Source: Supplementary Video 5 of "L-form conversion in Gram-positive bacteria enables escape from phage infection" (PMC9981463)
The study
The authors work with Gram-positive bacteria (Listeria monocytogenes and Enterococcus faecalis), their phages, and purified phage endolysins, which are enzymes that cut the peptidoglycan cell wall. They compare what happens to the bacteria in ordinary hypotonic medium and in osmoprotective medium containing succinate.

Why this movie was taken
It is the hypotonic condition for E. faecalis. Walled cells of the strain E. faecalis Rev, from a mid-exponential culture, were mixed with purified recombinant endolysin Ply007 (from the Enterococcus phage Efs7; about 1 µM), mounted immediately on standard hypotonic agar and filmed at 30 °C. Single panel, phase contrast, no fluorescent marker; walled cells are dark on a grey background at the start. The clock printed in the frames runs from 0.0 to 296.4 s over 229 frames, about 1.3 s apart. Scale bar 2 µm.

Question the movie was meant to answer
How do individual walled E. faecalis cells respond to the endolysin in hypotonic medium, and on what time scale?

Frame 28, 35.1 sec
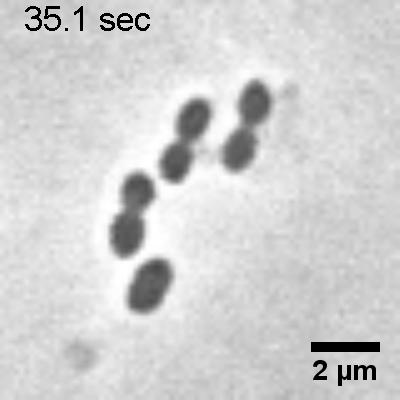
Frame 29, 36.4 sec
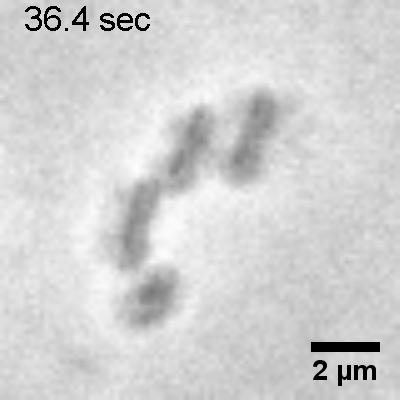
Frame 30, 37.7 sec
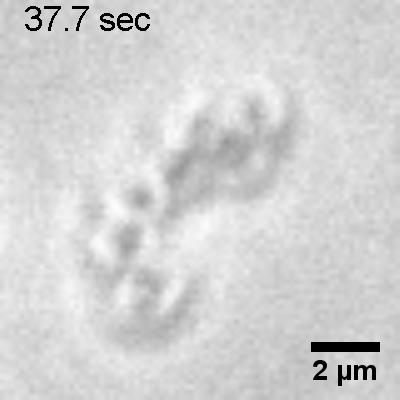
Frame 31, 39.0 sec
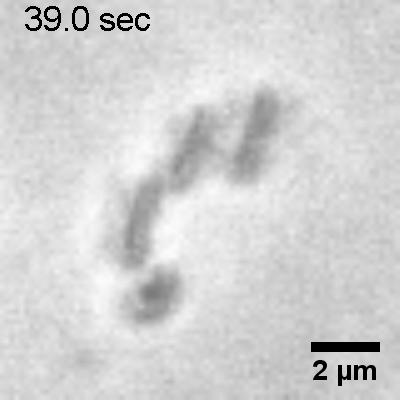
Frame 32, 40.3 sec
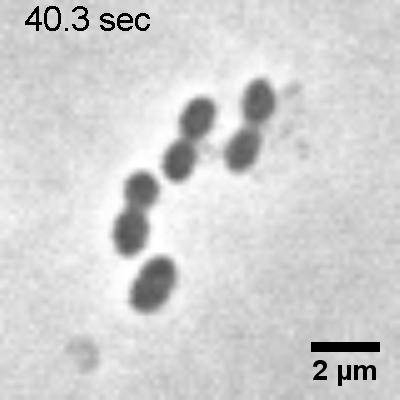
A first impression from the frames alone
A cell rounds into a dense sphere without osmotic support, holds about 13 s, then ruptures. Seen: this sister turns from ovoid to near-spherical at about 45-51 s, pulls away from its septal junction, stays phase-dark, then drops to a ghost between 63.7 and 65.0 s. No other cell does this. The volume estimate shows no clear swelling. Inference: the wall lost its shape-bearing stiffness over a large area before any breach opened, or the protoplast partly left its wall. Either would be a brief wall-deficient-like state in hypotonic medium, a short-lived version of the route that succinate stabilises. A transparent residual wall could still carry part of the load.

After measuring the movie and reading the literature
Weakened bacterium rounds up seconds before bursting
One of seven enterococcus cells treated with a wall-cutting enzyme parted from its sister, changed from an egg shape to a ball over about 6 seconds, stayed dark for about 13 seconds and then burst within one frame; why it did so is untested.

Endolysins cut the wall that holds a bacterium's shape and resists its internal pressure. No wall or membrane label exists here, so the cause of what follows is untested.

One of seven E. faecalis cells becomes a ball before it bursts. Its AR falls from 1.58 to 1.09 mainly between frames 35 and 40, stays near 1.07 while the cell remains phase-dark until frame 50 (63.7 s), and only a ghost is left in frame 51. Its width grows from 0.90 to 1.045 µm while six other cells change by no more than about 0.03 µm, so simple tilt and shared focus fail. The other six show no such rounding.

The dark neck to the sister fades before and during rounding, and the cell narrows and lengthens while attached. Some of this fading is focus drift. Volume shows no net gain over the early frames, but it dipped first and a rise of up to 10% during rounding is possible. Elastic recoil after septal release may contribute: the sister's AR also fell. But this cell passed far below its starting shape. I favour septal opening plus loss of shape-holding wall (about 65%). A wall-free state is not shown: the ghost does not decide it, and lack of clear swelling argues against a naked protoplast at full turgor.

No second hypotonic E. faecalis movie exists. In hypotonic Listeria, one isolated rod became a sphere within 1.4 s and lasted about five minutes; five objects already near-round at the start lasted at least 53-272 s. A second isolated rod vanished with no sphere seen, so rounding is not the only route there either. With succinate, E. faecalis mainly shows bulges and persistent distorted bodies, by eye, as the authors describe.

The source prints the ball in Fig. 3i at 1 min without comment, prints Listeria spheres in Fig. 3g, and states for phage-infected Listeria that hypotonic medium shortens the half-life of wall-deficient cells. The nearest outside result opened is P. aeruginosa explosive lysis: rounding in under 5-10 s, 86% of 150 round cells gone within 60 s, explained by loss of peptidoglycan integrity. B. subtilis shows the other route, local holes and blebs.

What is left as new is one coccus attacked from outside, with septal parting before rounding. It is a sound single-cell example of a known kind. Whether septal release sets up the rounding, and how often, needs wall and membrane labels over many chains.

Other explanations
1. Septal release with elastic recoil and an otherwise intact wall; later rupture separate. For: it narrowed and lengthened while attached, and the sister's AR also fell from 1.50 to 1.36 after release (partly focus). Against: this cell went well below its own starting AR (1.4 to 1.07) and widened 16%. About 15%.
2. Protoplast retracting within a persistent, transparent ovoid wall. For: the septal pole retracted. Against: the left edge bulged beyond the old outline; no rim resolved, though phase contrast could miss a thin wall. About 10%.
3. Tilt or roll. Simple tilt fails on width; rolling of a flattened three-axis cell is not excluded. About 5%.
4. Defocus or segmentation artefact: visible by eye in successive frames, and neighbours in the same focus keep their widths. Below 1%.
The remainder is left for causes not considered.

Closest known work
Nearest opened: PMC4834629, P. aeruginosa, own endolysin. Rods round in <5-10 s; of 150 round cells 86% survive <60 s and 35% <5 s; round cells exclude a dead-cell dye; loss of peptidoglycan integrity is inferred. Same order, time scale and explanation. Left as new: only one Gram-positive coccus, enzyme from outside, with neck loss preceding rounding.
PMC9981463 (source, opened): shortened half-life of wall-deficient Listeria; Listeria spheres; coccus case printed, not described.
PMC5589764 (opened): B. subtilis holes and blebs, contrasted with rounding and explosion.
PMC3565739 (not opened, abstract): theory of critical hole size.
PMC4401780 and PMC5847170 (not opened, abstracts): V. cholerae spheres; lysozyme-promoted L-forms.

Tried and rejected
Ghost outline as a test for a residual ovoid wall: ghosts (frames 51-88) lie inside the sphere outline and are too faint to decide. Volume as a test for water entry: changes below about 10% are not credible because contrast drifts with focus. Video 3: merged objects, a small object and two objects that were not round were left out of the lifetimes; one script stopped on a missing object after two rods. Video 6 was judged by eye because cells overlap.

